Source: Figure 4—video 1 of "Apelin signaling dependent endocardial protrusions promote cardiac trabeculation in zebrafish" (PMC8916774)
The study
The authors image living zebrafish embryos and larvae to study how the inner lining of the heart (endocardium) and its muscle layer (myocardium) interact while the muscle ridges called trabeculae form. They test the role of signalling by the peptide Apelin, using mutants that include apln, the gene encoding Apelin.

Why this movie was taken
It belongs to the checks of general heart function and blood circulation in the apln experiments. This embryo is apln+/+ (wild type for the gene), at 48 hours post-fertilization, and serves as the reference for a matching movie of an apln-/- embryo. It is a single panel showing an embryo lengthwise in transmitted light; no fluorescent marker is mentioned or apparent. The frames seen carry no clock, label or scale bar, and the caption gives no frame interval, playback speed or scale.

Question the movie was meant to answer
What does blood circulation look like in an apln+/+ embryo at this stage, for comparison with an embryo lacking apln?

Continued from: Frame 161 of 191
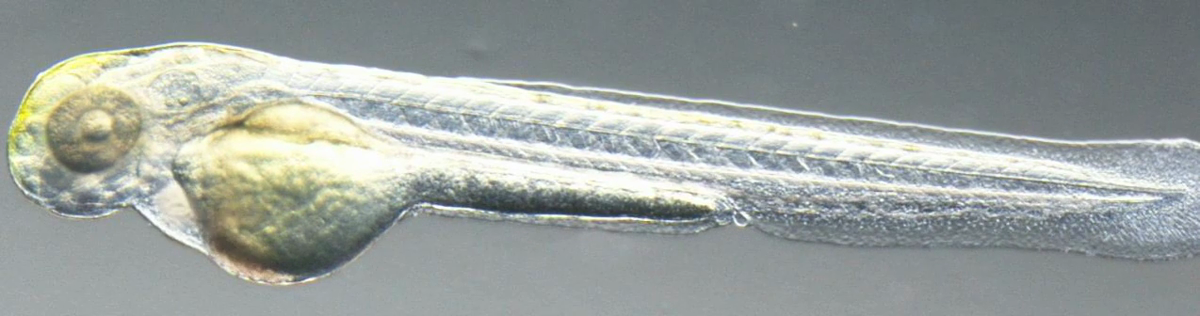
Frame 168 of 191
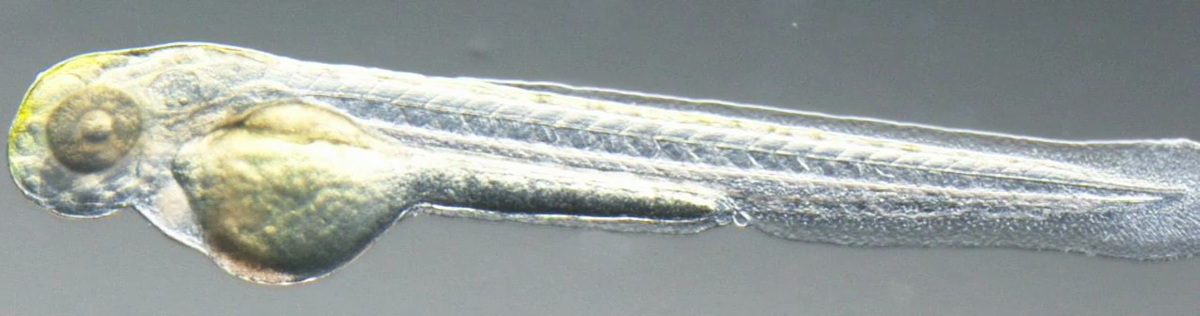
The heart again exchanges tint between its parts while blood keeps returning from the tail. The short curved line in the oval softens; the part beside the yolk stays red, then pales sharply as the head-side part reddens, and faint lines return by the end while the eye holds still. This fits a yolk-side chamber emptying into a head-side one, probably atrium into ventricle, although a wall sliding past could contribute.

The ventral caudal vein carries its pattern headward by almost half a body segment per new picture. The blood under the yolk does not widen and the pericardium stays narrow, so venous return is not visibly backing up.

In other zebrafish work, early heart formation depends on the Apelin receptor, but mainly through another ligand, Toddler/Elabela (PMC6731456). An embryo lacking only Apelin can therefore still form a heart, making comparison with this one meaningful.

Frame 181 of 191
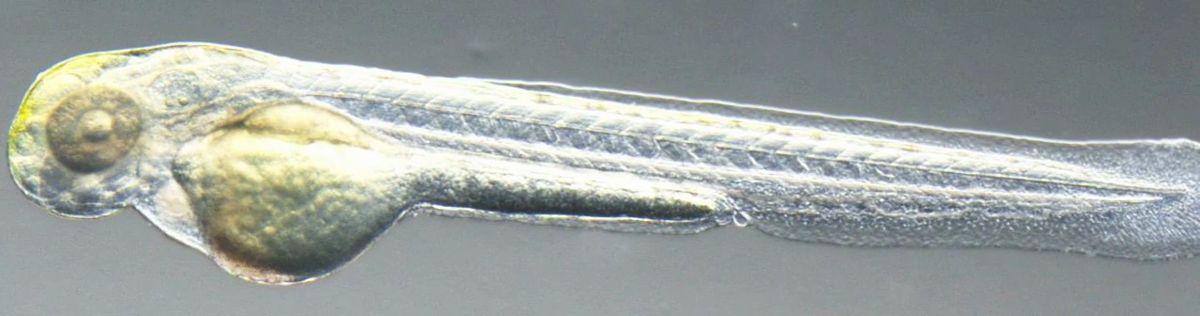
Red cells stream around fixed islands in the caudal vein plexus. A small dark gap above the pale strand along its lower edge keeps its place and shape in every frame and changes little, while the channels around it change about six times more than the fin fold. At this age in zebrafish, the plexus is a honeycomb of vessels around islands of stromal tissue, and this gap is probably such an island. Behind the vent, the ventral caudal vein carries its pattern headward by about a third of a body segment per new picture. In other zebrafish work, uneven flow between two branches later decides which is kept and which is pruned (PMC8318303).

The heart moves on through its beat: its head-side part pales and the yolk-side part reddens, with faint curved lines shifting between. The pericardium stays narrow and blood under the yolk does not widen, so there is still no sign of venous backup.

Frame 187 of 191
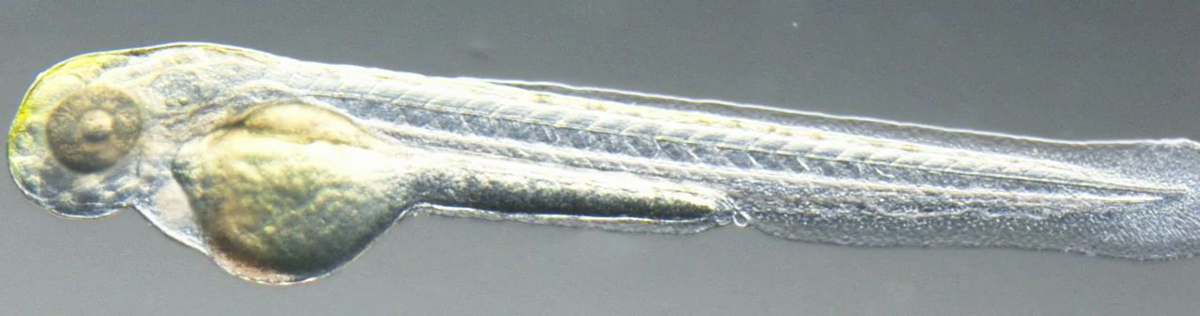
The heart reaches another point in a beat that has been regular throughout. A curved contour along the lower part of the oval fades, the yolk-side part pales and the head-side part reddens, while the eye holds still. The same sequence of contour and tint has returned about every third new picture, or 19 to 20 frames, without skipping. A faster beat sampled too slowly could give the same rhythm, so this is not a heart rate. The pericardial wall shifts very slightly in this rhythm. Motion in the aorta, caudal artery and common cardinal vein also rises and falls with it, as expected if each beat drives and draws blood.

The layer under the yolk keeps its width and tint while its red cells rearrange. In zebrafish, the common cardinal vein is the largest vein at this stage (PMC8539546), so a wide layer of blood is normal there. Oedema normally builds over hours, so the narrow pericardium suggests adequate circulation before filming as well.

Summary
The apln+/+ embryo runs a working closed loop. Its heart beats, the aorta and caudal artery carry blood tailward, and the caudal and cardinal veins return it toward the common cardinal vein over the yolk. No frame interval is given and a new picture appears only every sixth frame, so times are frame numbers.

The heart cycled steadily from frame 1 to 191, repeating its contours and tint about every 19 to 20 frames. A faster beat sampled too slowly could give the same rhythm. The head-side and yolk-side parts gained haemoglobin tint about two-fifths of a cycle apart, as expected if ventricle and atrium fill in turn, although overlap leaves the chambers uncertain.

Vessel contents changed about five to eight times more than the fin fold or trunk muscle. In the ventral caudal vein, red-cell patterns moved headward in nearly every new picture, typically by about a third of a body segment. Several intersegmental vessels also changed, and a weaker signal appeared in the head. Arterial and venous motion rose and fell with the heart's rhythm. The pericardium stayed narrow and blood under the yolk did not widen.

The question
The movie answers the question for this embryo: apln+/+ circulation at 48 hpf is complete, regular and in the normal directions. The heart beats throughout, red cells move in the aorta, cardinal vein, tail plexus, some intersegmental vessels and common cardinal vein, and no oedema or pooling is visible. True heart rate, flow speed in physical units and ejected volume cannot be read. In the matching apln-/- movie, the heart also beats and the same main vessels show moving blood, including intersegmental vessels, so loss of apln does not visibly stop the circulation. Sampling prevents comparing the two rates, and one embryo of each genotype cannot exclude subtler differences.

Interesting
1. The front of the head and parts of the back look yellow, although the eye is only light brown. Yellow pigment cells (xanthophores) may be developing while melanin is suppressed; edge colouring by the optics is an alternative. Confidence is low to moderate. Imaging rotated embryos, pteridine autofluorescence and a xanthophore marker would test this.

2. Only some intersegmental vessels show passing blood in a given step. Red cells may pass in single file and intermittently, or some vessels may carry mostly plasma or not yet be open. Confidence is moderate that cells pass in several. Fast imaging of *gata1*-labelled red cells with labelled endothelium would separate these.

3. The ventral caudal vein behind the vent carries the clearest stream, around islands that stay fixed. In other zebrafish work, two neighbouring branches of this plexus have similar flow at 48 hpf, and the lower one is later pruned as its flow falls (PMC8318303). Whether this channel persists is unknown. Following the same vessel with red-cell and vessel markers over the next day would show it.

